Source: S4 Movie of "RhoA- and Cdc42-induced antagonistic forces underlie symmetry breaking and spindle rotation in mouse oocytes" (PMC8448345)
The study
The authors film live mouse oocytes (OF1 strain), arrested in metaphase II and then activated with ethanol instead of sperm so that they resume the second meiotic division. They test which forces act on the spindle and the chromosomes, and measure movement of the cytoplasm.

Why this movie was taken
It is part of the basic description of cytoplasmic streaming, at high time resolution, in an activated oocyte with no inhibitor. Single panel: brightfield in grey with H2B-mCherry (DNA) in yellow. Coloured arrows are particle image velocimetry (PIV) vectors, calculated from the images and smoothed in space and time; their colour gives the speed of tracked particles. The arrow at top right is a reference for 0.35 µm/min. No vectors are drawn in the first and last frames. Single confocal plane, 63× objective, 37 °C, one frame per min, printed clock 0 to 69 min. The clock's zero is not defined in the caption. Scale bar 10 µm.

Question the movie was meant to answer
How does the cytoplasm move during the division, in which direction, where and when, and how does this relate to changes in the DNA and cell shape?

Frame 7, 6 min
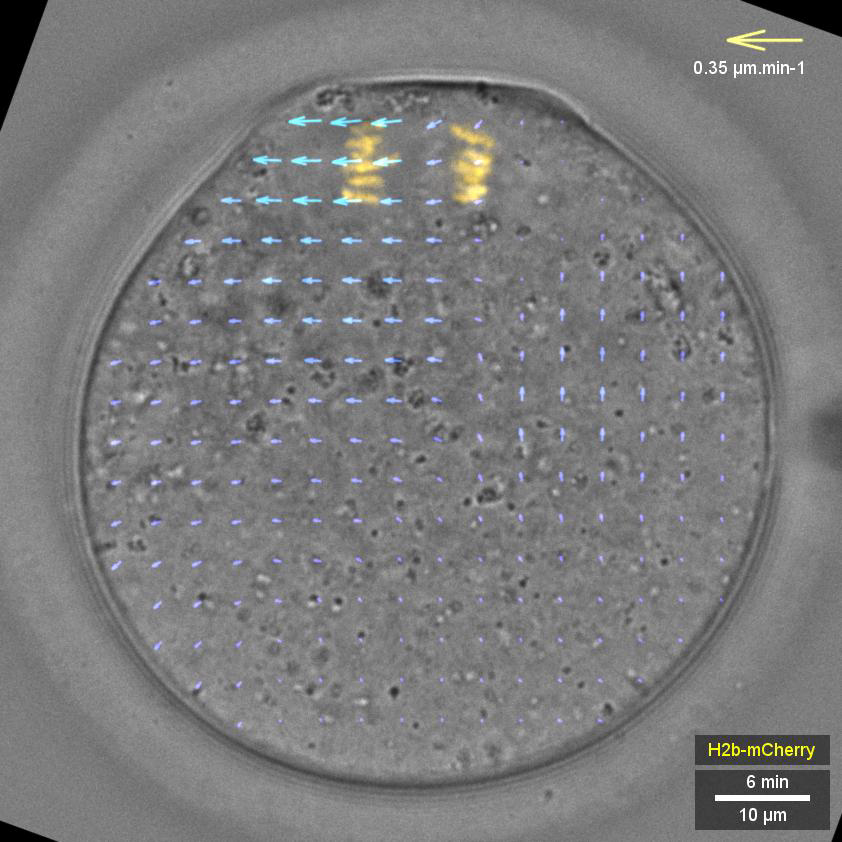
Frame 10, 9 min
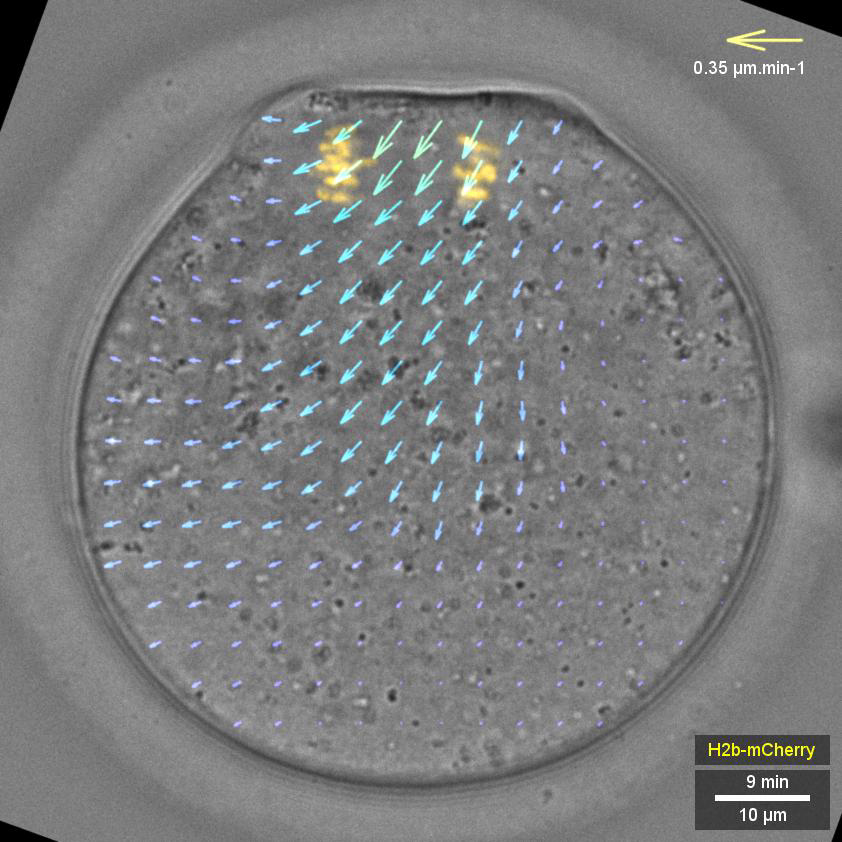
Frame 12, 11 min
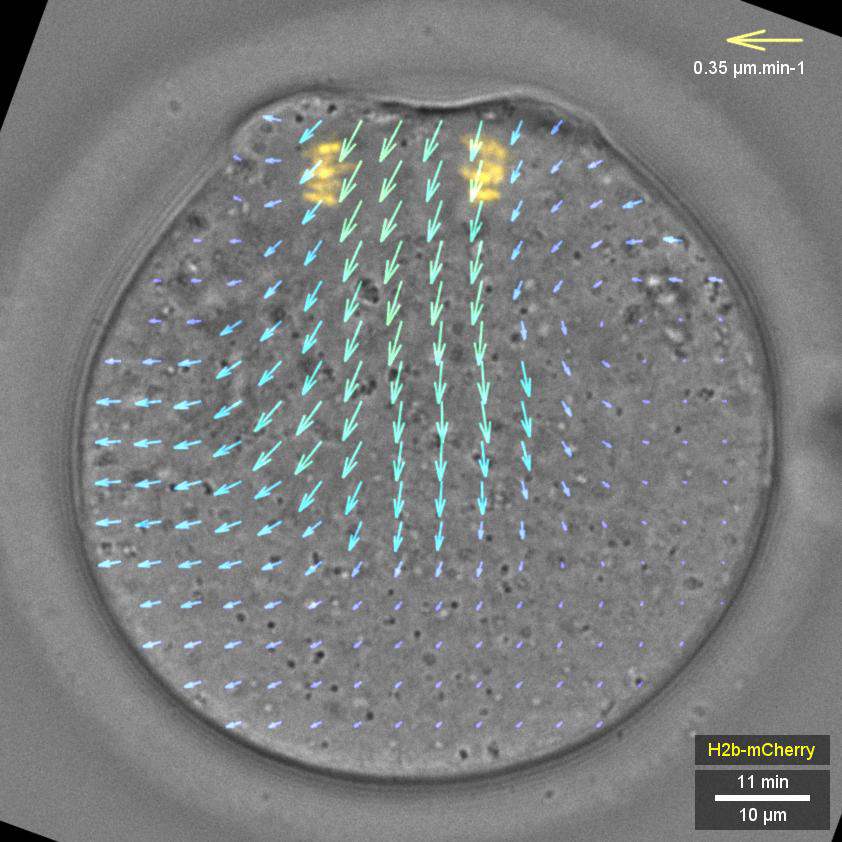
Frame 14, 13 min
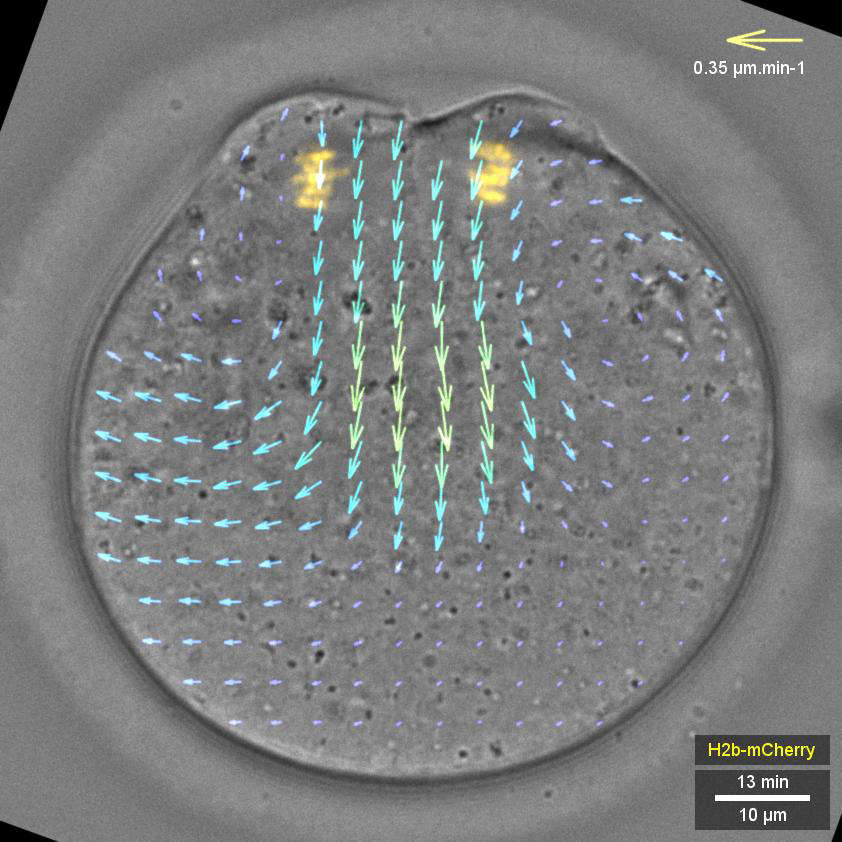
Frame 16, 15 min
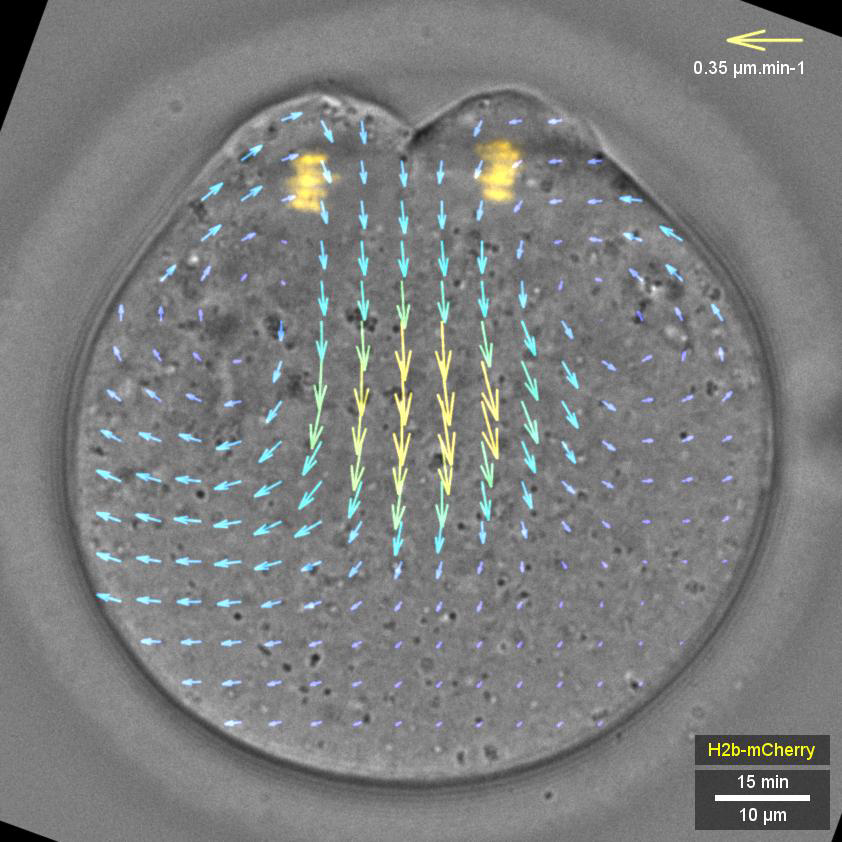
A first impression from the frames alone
The cortex looks asymmetric about ten minutes before the chromatids tilt. The axis between the sets tilts only from about 15-18 min. Already at 5-6 min the clearest cortical shoulder stands beside the set that later enters the polar body. From about 11-15 min a dark diffuse band appears at the base of that bulge, and by 17-18 min it runs from the notch to the flank; the other bulge has no matching band. The band is probably a fold or furrow above or below the focal plane. If so, one bulge is already being outlined in depth while both sets are still level, and cortical contractility may select the polar body with spindle rotation following. A pre-existing tilt of the cell or spindle in depth could give the same picture.

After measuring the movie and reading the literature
A dark line marks the future polar body
In both usable mouse eggs (2 of 2), a dark line, probably an out-of-focus membrane fold, appears under the bulge that becomes the polar body about 4 to 14 minutes before the chromosomes clearly tilt in the image plane, but the eggs may simply lie obliquely to the focal plane.

What cannot be decided comes first. The movie is a single plane, so the depth of the suspected fold is untested, and nothing here shows contractility. Two eggs carry the usable brightfield evidence.

After activation the second meiotic spindle lies parallel to the egg surface, two bulges rise over the separating chromatid sets, and the spindle turns so that one set enters the polar body. The reader proposed that the cortex over the winning set differs about ten minutes before the turn.

Part of this holds. S1 is the same egg without arrows. The axis starts tilted, with the winning set about 1.2 um higher, is within 3 degrees of level from about 4 to 14 min, then tilts steadily. The early shoulder is not one-sided: both outlines bend similarly at 4-7 min, and in the S10 control the losing side bends first. Shoulder as a marker: 0 of 2. What differs early is optical: the rim contrast of the left bulge reverses by 6 min, the right does not, suggesting the bulges lie at different depths.

The dark band is real. It stands out under the winning bulge from 10-11 min, 4-5 min before clear tilt; a weaker left band follows from 15 min. Image texture jumps at 10-11 min, so a focus or cell shift helped reveal it. In the S10 egg the line is stronger: right and left scores are equal or lower on the right to 8 min, then 25.6 against 13.9 at 10 min and 36.6 against 13.5 at 14 min, while the axis leans slightly the wrong way; tilt passes 2 degrees at 24 min. An earlier, cruder box measure missed it. So the line precedes tilt on the extruded side in 2 of 2 eggs, a match chance gives one time in four. In one S8 egg F-actin is even at 6-8 min, then 1.3-1.9 times higher over the winning side at 10-14 min, before the projected axis turns.

The line is most likely a defocused basal fold. Real early favouring of one side is credible, but oblique viewing is nearly as likely, and selection by contractility is unsupported. The paper already covers the general point: Figs 4C and 5B plot early asymmetry, Fig 7F shows the extruded set nearer the cortex early in 76.4% of 70 eggs, and a reviewer raised it. It does not mention the line. PMC3179692 places shoulder furrows after rotation. What is left as new is the timing and side of the line in two eggs.

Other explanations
1. Oblique viewing alone, with comparable folds on both sides and one made visible by depth (40%). For: opposite rim contrast by 6 min, texture jump at 10-11 min, weaker left band from 15 min, and in S10 the extruded bulge's rim looks blurred. Against: side matches fate in 2 of 2 eggs; in S10 the left score never exceeds 17.7 against right 25.6-44.4 at 10-26 min. 2. Chromosome position first, cortex following: the paper's model, compatible with the best explanation. For: S4 right set starts 11-12 px higher and 1.1-1.25 um nearer the traced cortex at S1 frames 2-4. Against: S4 distances equalise or favour the left at S1 frames 5-12; in S10 the extruded set starts 4 deg lower; in S8 the 10-14 min projected distances (28-30 px extruded, 26-28 internalised) do not favour it. 3. Cortical contractility selects the set and rotation follows (10%). For: order of events only. Against: not imaged; the paper shows paired myosin rings and later invasion over the losing side. 4. Arrow or encoding artefact: excluded, S1 has no arrows and S10 repeats it. Percentages for the favoured reading (50), 1 (40) and 3 (10) compete; 2 is not exclusive.

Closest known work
PMC8448345 (source, opened): early chromatid-to-cortex asymmetry predicts the extruded set, and actin is unequal before rotation in 1 plotted egg. Same: asymmetry before tilt. Differs: no membrane fold. PMC3179692 (opened in passages): cap protrusion plus unilateral midzone furrow rotate the spindle; bilateral furrows form at the shoulder of the protruding cap after rotation. Same: furrow at the polar-body base. Differs: here a line at that base appears before rotation. Wang et al. 2020 on hydrodynamic forces was not found in PMC; as the source describes it, rotation follows spontaneous Arp2/3 and myosin II asymmetry at the cortex, close to the reader's hypothesis. PMC6168559: abstract opening only. Left as new: the timing and side of the brightfield line in 2 eggs.

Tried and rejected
Could not be run: depth of the fold (63x movies are single planes), membrane or myosin signal in these eggs, more eggs (limit of 5 other movies reached). In-plane shoulder as marker: failed in 2 of 2 eggs. Cortex distance after S1 frame 12: not used, the trace cuts along the band. First S8 mask failed (distances and actin in a check invalid) and was redone; its 4-min actin ratio 2.98 is discarded because the next values are 1.05 and 0.98. A first box measure on S10 did not show the line (right about 1.0-1.4 from 4 to 26 min, left rising 0.3 to 1.2); it mixes granules and rim. An oriented line filter excluding the rim, chosen after I had seen the line, showed it. S2: two near-equal bulges while the axis is level (by eye), no support for an early outline asymmetry.

